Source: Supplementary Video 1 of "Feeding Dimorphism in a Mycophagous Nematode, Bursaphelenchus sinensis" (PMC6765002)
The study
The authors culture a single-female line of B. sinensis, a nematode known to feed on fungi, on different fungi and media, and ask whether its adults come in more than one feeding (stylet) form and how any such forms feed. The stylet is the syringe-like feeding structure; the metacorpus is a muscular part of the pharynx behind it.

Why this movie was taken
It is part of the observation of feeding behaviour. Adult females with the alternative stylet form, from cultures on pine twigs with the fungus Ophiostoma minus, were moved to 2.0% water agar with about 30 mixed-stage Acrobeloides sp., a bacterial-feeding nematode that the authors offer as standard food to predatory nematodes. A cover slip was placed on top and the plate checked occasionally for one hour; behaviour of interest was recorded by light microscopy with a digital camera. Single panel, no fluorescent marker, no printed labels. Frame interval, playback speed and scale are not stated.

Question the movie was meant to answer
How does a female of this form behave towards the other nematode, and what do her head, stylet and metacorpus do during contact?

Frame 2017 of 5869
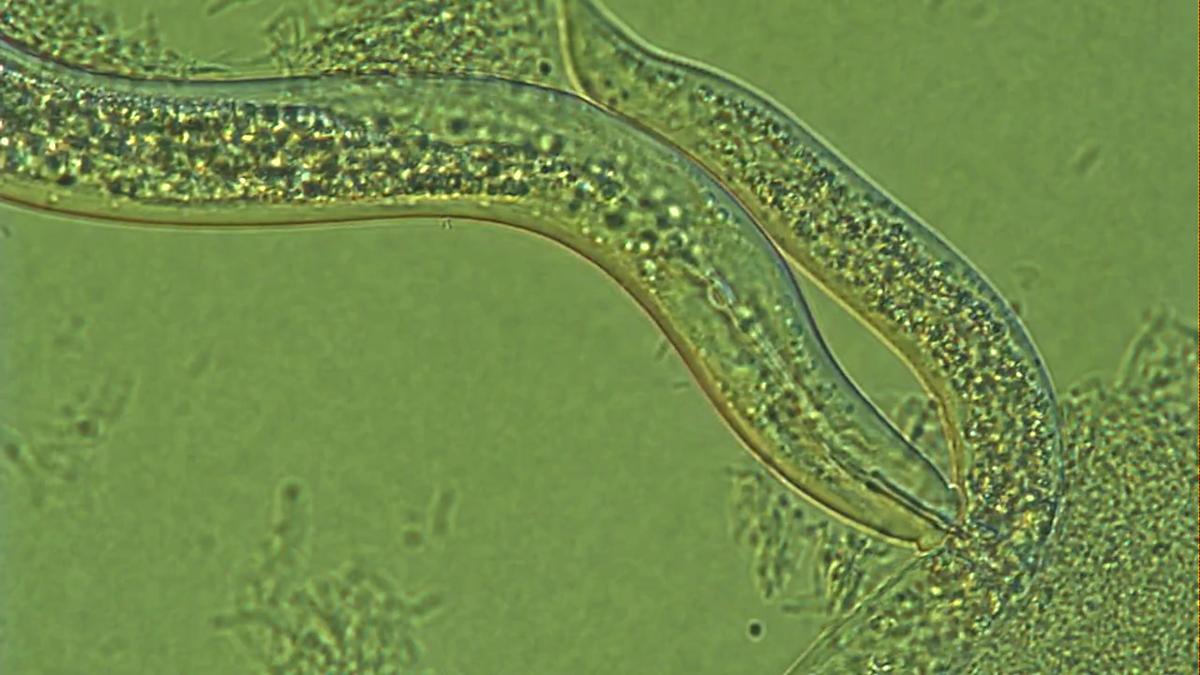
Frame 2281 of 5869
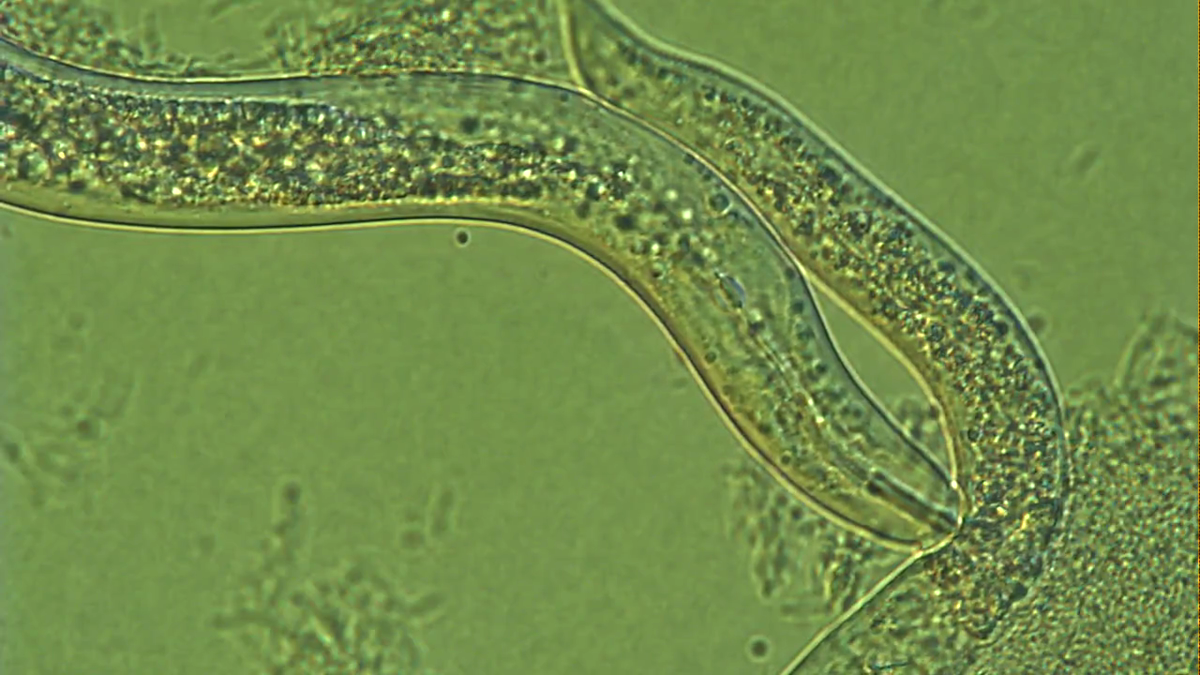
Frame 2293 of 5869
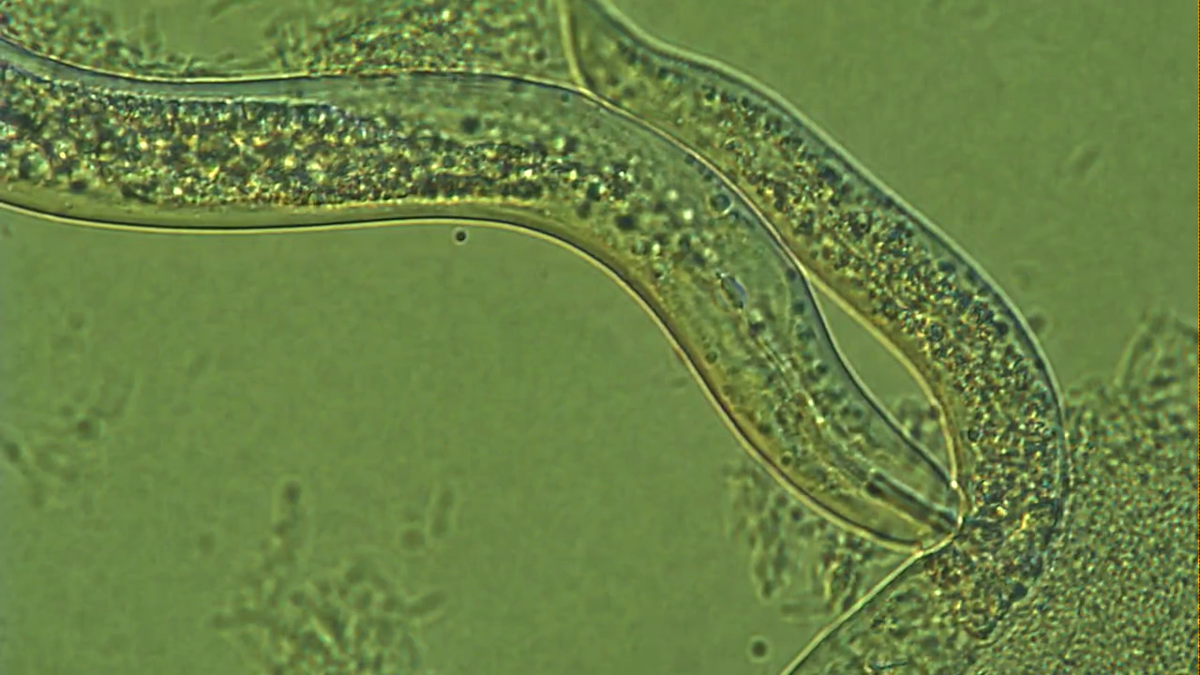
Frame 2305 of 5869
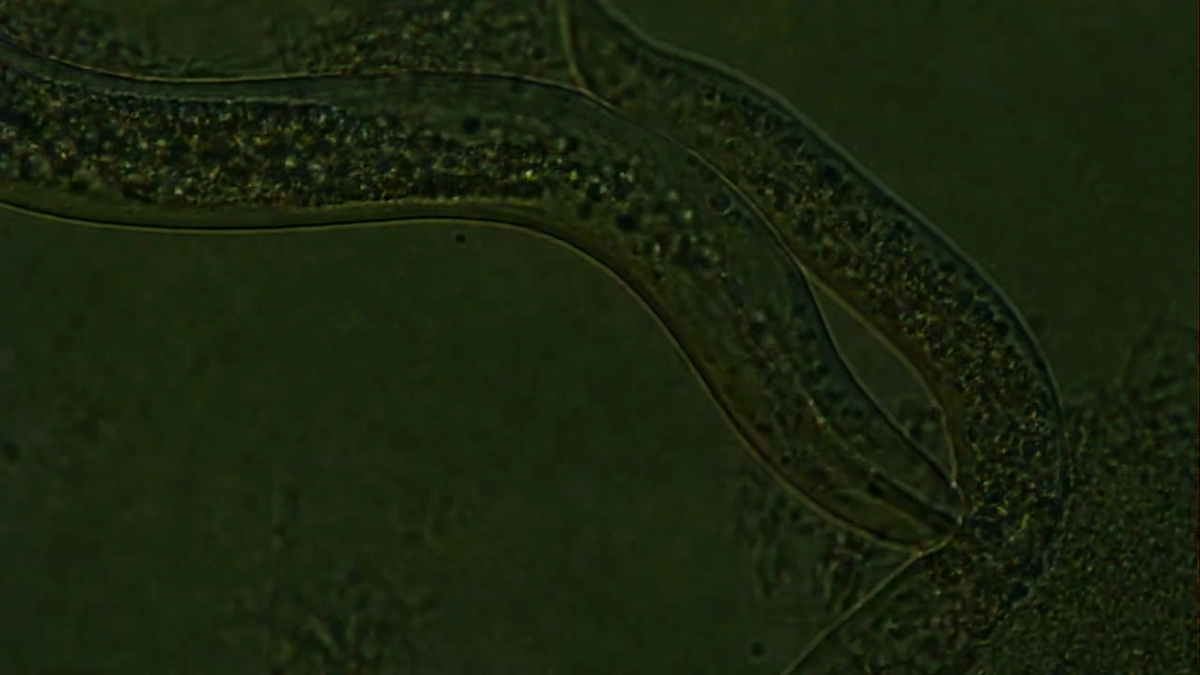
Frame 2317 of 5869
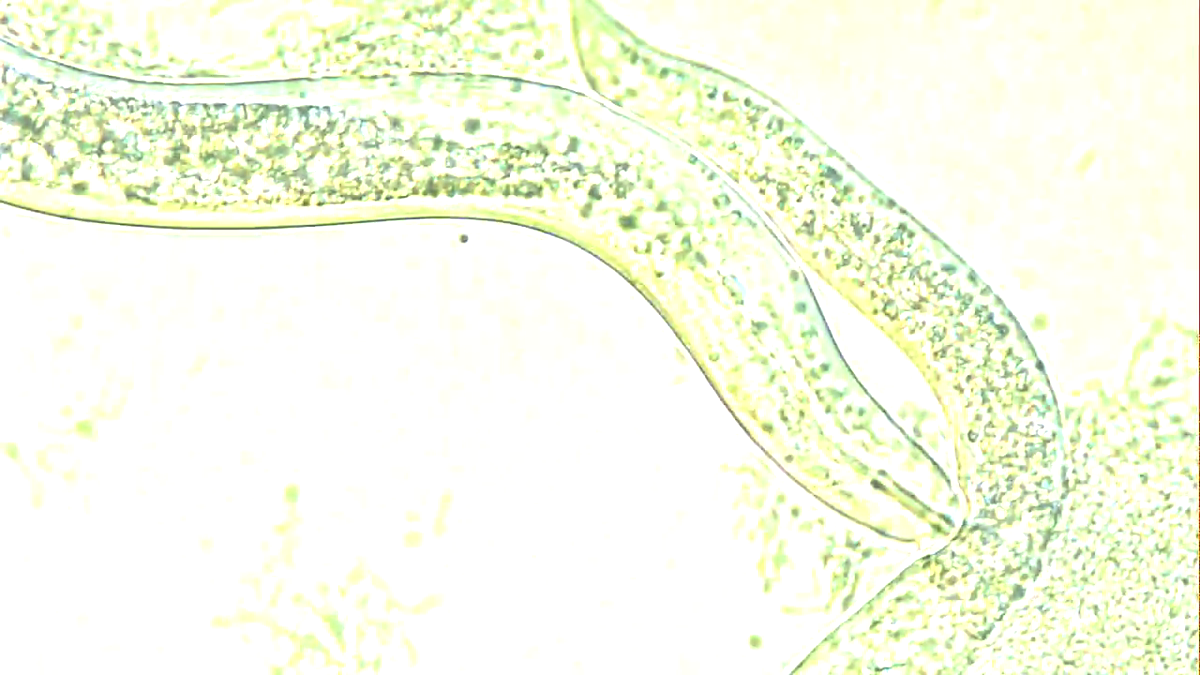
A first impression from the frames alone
Head rocking and metacorpal pumping stop together and restart together, as two phases within one unbroken attack. Frames: the female rocks and opens the valve repeatedly until about 1750-1780. She then holds her head nearly fixed, and no valve opening was found in sampled views from about 1761 to 2321. Both resume after about 2329, and her lips never leave the contact. Known: in stylet-bearing nematodes, gland secretion and suction use the same stylet lumen and are often separate phases. Inference: the hold may be a secretion (salivation or digestion) phase or a rest between probing and drinking phases, which would mean this form has a structured predatory feeding sequence.

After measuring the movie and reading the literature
One long feeding pause of unknown purpose
In one filmed attack, a predatory worm once stopped sucking and then went still for about a tenth of the film while her lips stayed on the prey, but this happened only once, ended during a sudden change in image brightness, and the film cannot show whether she was resting or releasing digestive fluid.

What could not be tested comes first. The film is available only one frame in ten, shows one attack, and gives no view of gland flow. Full-rate scoring, repeats and a real secretion test cannot be done here.

A predatory-form female of Bursaphelenchus sinensis holds another nematode by the lips, sweeps her head, and now and then opens the valve of her pharyngeal pump. The first reader saw her go still and stop pumping, and suggested separate feeding phases.

The pause exists, once. Of 555 images, 58 show a clearly open valve. Openings up to 1751 are followed by none until 2331. An automatic score flags 0 of 52 images in 1781-2291 at any threshold tried, with two borderline images just before (1761, 1771). Openings at 2391 and 2421 in nearly the same focal plane show that strokes could have been seen, although very brief strokes may be missed.

The two activities did not stop together. Head motion ran down gradually, from 2.2 px per ten frames before the pause to 0.6 at 2091-2291, and was quiet only 100-200 frames after the last stroke. They restarted together within sampling, but during a large brightness jump, so light or handling may have triggered the restart.

Is the pairing chance? A gap this long has P = 0.07 by itself. Finding so quiet a head inside it has P = 0.002-0.005 by shifting one record against the other, a post hoc test on one episode. This favours a common lull. But no lasting coupling follows: no openings appear in 32 images at 4121-4431 while the head sweeps widely, nor in the last 200 frames, while eight fall in 4441-5001 with a fairly quiet head. Outside the hold, head motion around openings is ordinary (P about 0.35).

Is it secretion? The authors recognise secretion as pulsation of the front of the metacorpus. I first found that region least active in the hold, but in equally still images this disappears, and relative to a control patch it is if anything more variable in the hold (2.9 against 1.2; 20 and 7 images). I see no discrete pulse, but the test lacks a positive control. Rest (about 50%) and secretion (about 20%) both remain.

The paper reports occasional pumping and wiggling and argues that digestion and suction are simultaneous, unlike the staged feeding it cites for other predators. The hold is not described in the text, Figures 1-3 or the supplement text. One hold in one animal does not overturn that account. Full-rate films of several attacks under constant light would decide.

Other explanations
1) Secretion phase, as in the injection-then-sucking order the paper cites for Seinura and Ektaphelenchoides: about 20%. For: valve closed, head still, lips attached; anterior region relatively a little more variable than its control in the hold at matched stillness (small n, patch choice and focus uncontrolled). Against: comes mid-feeding after many strokes, seen once; no discrete pulse visible in the aligned images; authors report secretion often during pumping. No known secretion pulse was available as positive control, so the test is inconclusive.
2) Chance overlap of a long stroke interval with an unrelated quiet head spell: about 10%. For: P = 0.07 for the gap alone; no coupling outside the hold. Against: joint shift test P = 0.002-0.005, though post hoc.
3) Handling or focus effects for the whole lull: about 10%. For: refocusing at about 2031-2071. Against: valve stops near 1751-1771, well before. For the restart alone, a light or handling trigger is about 50%: exact coincidence with the brightness jump and uneven shading; a camera-only exposure change would not touch the worm.
4) Strokes continuing but missed by 1-in-10 sampling or defocus: about 10%. Against: the same sampling caught 58 openings and found them again after 2341. Not excluded: very brief strokes or strokes in step with sampling.
5) Freeze frame: excluded. Splice at the brightness jump: not seen, worm and debris continuous.

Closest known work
Nearest: PMC6765002 (opened, the source): same attack; occasional pumping, wiggling and uncoordinated secretion. Left as new: one unreported hold in which the valve stops, then the head quiets, with lips attached. It is also my only source for staged feeding in Seinura tenuicauda, S. caverna and Ektaphelenchoides spondylis; those originals were not found in the open collection. PMC5677172 (passages read): pumping and tooth movement about 1:1 in Pristionchus pacificus predation; different apparatus and tighter coupling than here. PMC5760098 (passages read): silencing body-wall muscle inhibits pumping in C. elegans, and touch, heat and blue light cause pumping quiescence; body state can be linked to pumping, but here the valve fails first. PMC7787460 and PMC7266015 (passages read): Seinura species; no feeding timing. PMC13567079 (one passage): plant-parasite glands, no valve timing. PMC12205622 (abstract only): pumping and movement cease in C. elegans caught by a fungus; quiescence in prey, not in a feeding predator.

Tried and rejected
Anterior-metacorpus argument against secretion: failed the stillness-matched check, withdrawn. Freeze: rejected. Particle tracking to verify constant playback speed: tracked only 1831-2281; speed unverified. Full-rate scoring and gland-flow imaging: cannot be run on these data. Head-pump coupling outside the hold: sought, not found. Two runs failed from memory limits and were redone. Valve tracker lost the target before about 301, so earlier frames are excluded. Background correction of head flow lowers values slightly and does not change the order of onset.

